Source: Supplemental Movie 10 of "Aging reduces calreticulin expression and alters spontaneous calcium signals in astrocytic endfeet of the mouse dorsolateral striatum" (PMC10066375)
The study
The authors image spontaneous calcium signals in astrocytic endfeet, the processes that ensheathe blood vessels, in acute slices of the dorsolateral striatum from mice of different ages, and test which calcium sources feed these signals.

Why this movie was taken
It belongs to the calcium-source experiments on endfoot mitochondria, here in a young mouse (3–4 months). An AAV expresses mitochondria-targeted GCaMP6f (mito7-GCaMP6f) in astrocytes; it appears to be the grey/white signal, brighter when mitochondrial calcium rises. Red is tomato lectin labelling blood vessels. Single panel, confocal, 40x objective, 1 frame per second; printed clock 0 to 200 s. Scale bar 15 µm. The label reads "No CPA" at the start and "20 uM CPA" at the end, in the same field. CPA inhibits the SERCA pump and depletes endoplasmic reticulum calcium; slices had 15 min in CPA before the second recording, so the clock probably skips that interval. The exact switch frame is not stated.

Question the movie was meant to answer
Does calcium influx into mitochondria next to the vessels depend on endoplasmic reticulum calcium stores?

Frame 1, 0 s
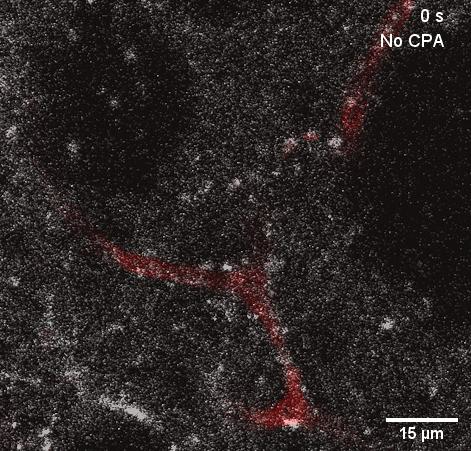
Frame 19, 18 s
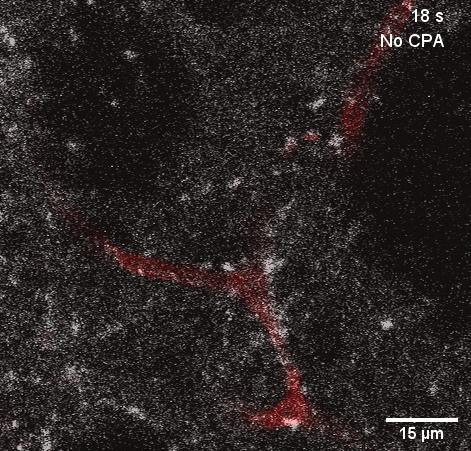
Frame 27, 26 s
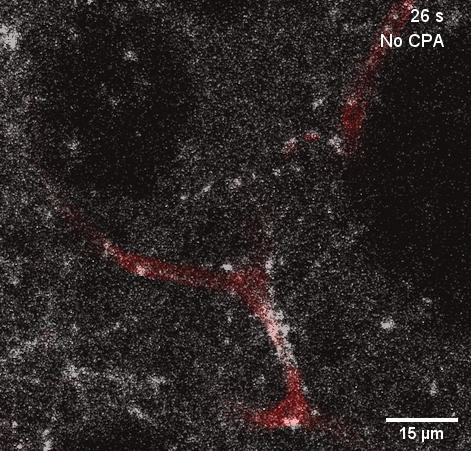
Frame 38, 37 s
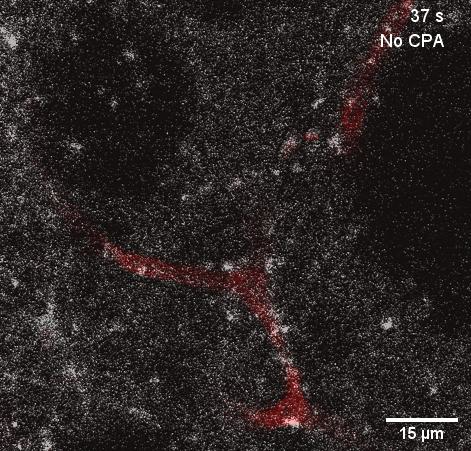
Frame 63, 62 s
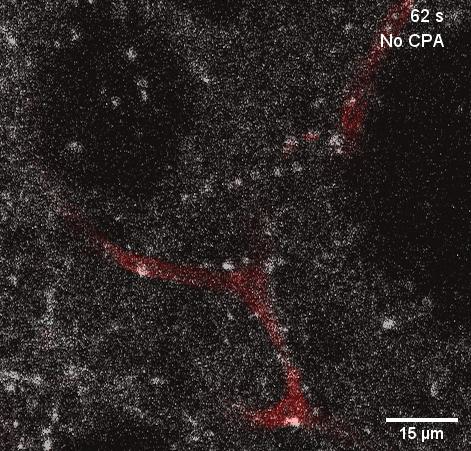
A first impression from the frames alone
Branches of one astrocyte fire one at a time for over a minute before the whole cell fires. Once the large event outlines the star-shaped cell (79-84 s), the earlier 'separate neuropil' events fall on its arms. The lower branch is bright at 0 s and decays, a horizontal process is weakly lit at 26-28 s, the upright process and its upper branch fire at about 40 s, the left process at 45 s, and the horizontal process again at 73-75 s. The upright process fires at 78 s and the core fills at 79 s. Seen: the positions match. Inference: each branch is an independent calcium compartment, and the whole-cell rise needs two branches active within a few seconds, or stores and IP3 receptors primed by earlier events. This looks like threshold integration from branches to soma, which the notes do not state because they treated the early events as separate processes.

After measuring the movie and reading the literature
Astrocyte arms light up before whole cell
In one star-shaped astrocyte in a mouse brain slice, separate arms show calcium rises inside their mitochondria at different times for over a minute before a single wave, starting in one arm, spreads through the cell body; whether two arms must act together to start it could not be tested with one event.

Two tests this claim needs cannot be run: a fill showing that the arms are one cell, and a shuffle test over many cell-wide events. There is one cell and one such event.

What is seen is clear. The sensor reports calcium entering astrocyte mitochondria. Away from the vessel, separate flashes occur at the lower branch (0 s), horizontal arm (26, 51, 73 s), upright arm (38 s) and left arm (44 s), while the upper core stays flat. At 78 s a rise begins at the base of the upright arm, fills the core by 79-80 s, and reaches right-upper arm, lower branch and left arm within about four seconds. Drift is below a pixel, background is flat and the splice comes later.

Several measurements cut against the first reader. Only upright and lower events overlap the later cell outline by more than half; left overlaps by 0.08, though it re-fires with the wave. The horizontal arm, supposedly one of the two triggers, shows no further rise when the cell fires. It may be refractory or may belong to a neighbour. The lower core did brighten a little during its 73 s event.

The two-arm rule is untested rather than refuted. Against it, upright and left fired six seconds apart without recruiting the core, and 42% of the preceding time lies within five seconds of some branch onset. Movie 9, one aging cell with a soma-like body, gives a mixed count: an arm leads the body in 4 of 4 rises, two arms lead in 3 of 4, one arm in 1 of 4, and one multi-arm episode produced no detected body rise. Because those arms adjoin the body, a single inward wave explains the order equally well. The other four movies offer no comparable cell.

After CPA, with regions realigned, no arm-scale events remain, only isolated small frames. This fits the paper's ER result but does not establish the source of this event.

The paper uses the movie for endfoot events beside vessels. Figures 2, 7, 8 and 9 show no such astrocyte; the supplement PDF is an unreadable placeholder. The nearest known work already describes local responses, a threshold at the soma, and inward then outward flow in 995 astrocytes (PMC11649242), and events that fade or invade the soma (PMC11089000).

What remains is a mitochondrial view of a known sequence in one striatal cell, and one skipped arm. Filled cells and longer recordings would show whether recently active arms are regularly skipped.

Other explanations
1. Two arms must coincide: about 0.15, NOT testable here. Against: upright (38 s) and left (44 s) fired 6 s apart and the core stayed flat; 42% of 0-78 s lies within 5 s after some branch onset, so the preceding horizontal event is expected often by chance. In Movie 9, 1 of 4 body rises (189 s) had only one arm ahead (up-arm 187; mid-arm 190), and one episode with two arms and the lower endfoot (114-117 s) gave no detected body rise. FOR it, and against my reading: in 3 of 4 Movie 9 rises two arms led (22 and 31 before 33; 82 and 84 before 88; 142 and 145 before 146 s). Those arms adjoin the body, so one inward wave would give the same order.
2. Priming by earlier events: about 0.15. Upright failed at 38 s and invaded at 78 s, but the second was simply brighter and nearer the core. PMC11089000 reports the opposite sign for prior activity.
3. Some arms belong to neighbours: horizontal about 0.4, left about 0.25, upright 0.05. No fill, cannot be run.
4. Motion, focus or splice artefact: under 0.02.
5. Sensor partly cytosolic (diffuse bright soma): about 0.2; no colocalisation available.

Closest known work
Nearest: PMC11649242 (passages opened): domains respond locally, the soma joins above about 23% active, flow is inward then outward. Same sequence. Differs: cytosolic GCaMP6f, cortex in vivo, sensory-evoked, 995 astrocytes.
PMC11089000 (passages opened): distal events fade or reach the soma, conditional on arousal and prior calcium. Differs: hippocampus in vivo; more prior activity reduced propagation in low-arousal events.
PMC10278990 (passages opened): signals start in processes and reach the soma; locomotion, cortex.
PMC10066375 (source): same construct and tissue, endfeet only.
Left as new: only the readout (mitochondria-targeted sensor), striatal slice and spontaneous setting, plus the skipped horizontal arm in one cell. My 8 searches found no paper showing this with a mitochondrial sensor, but the source's reference 41 for this construct was not found or read, so prior description is quite possible.

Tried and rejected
- Could not be run: single-cell fill, shuffle test of cell-wide events (n=1), mitochondrial colocalisation.
- First drift estimate gave zeros (static content); redone with the splice shift as positive control.
- First CPA ROIs ignored the splice shift; redone.
- First onset-map call ran out of memory; rerun.
- Movie 9 first judged from one body event; all four now counted, and 3 of 4 weaken my case against the two-arm rule.
- The earlier draft counted 7 searches; it was 8.

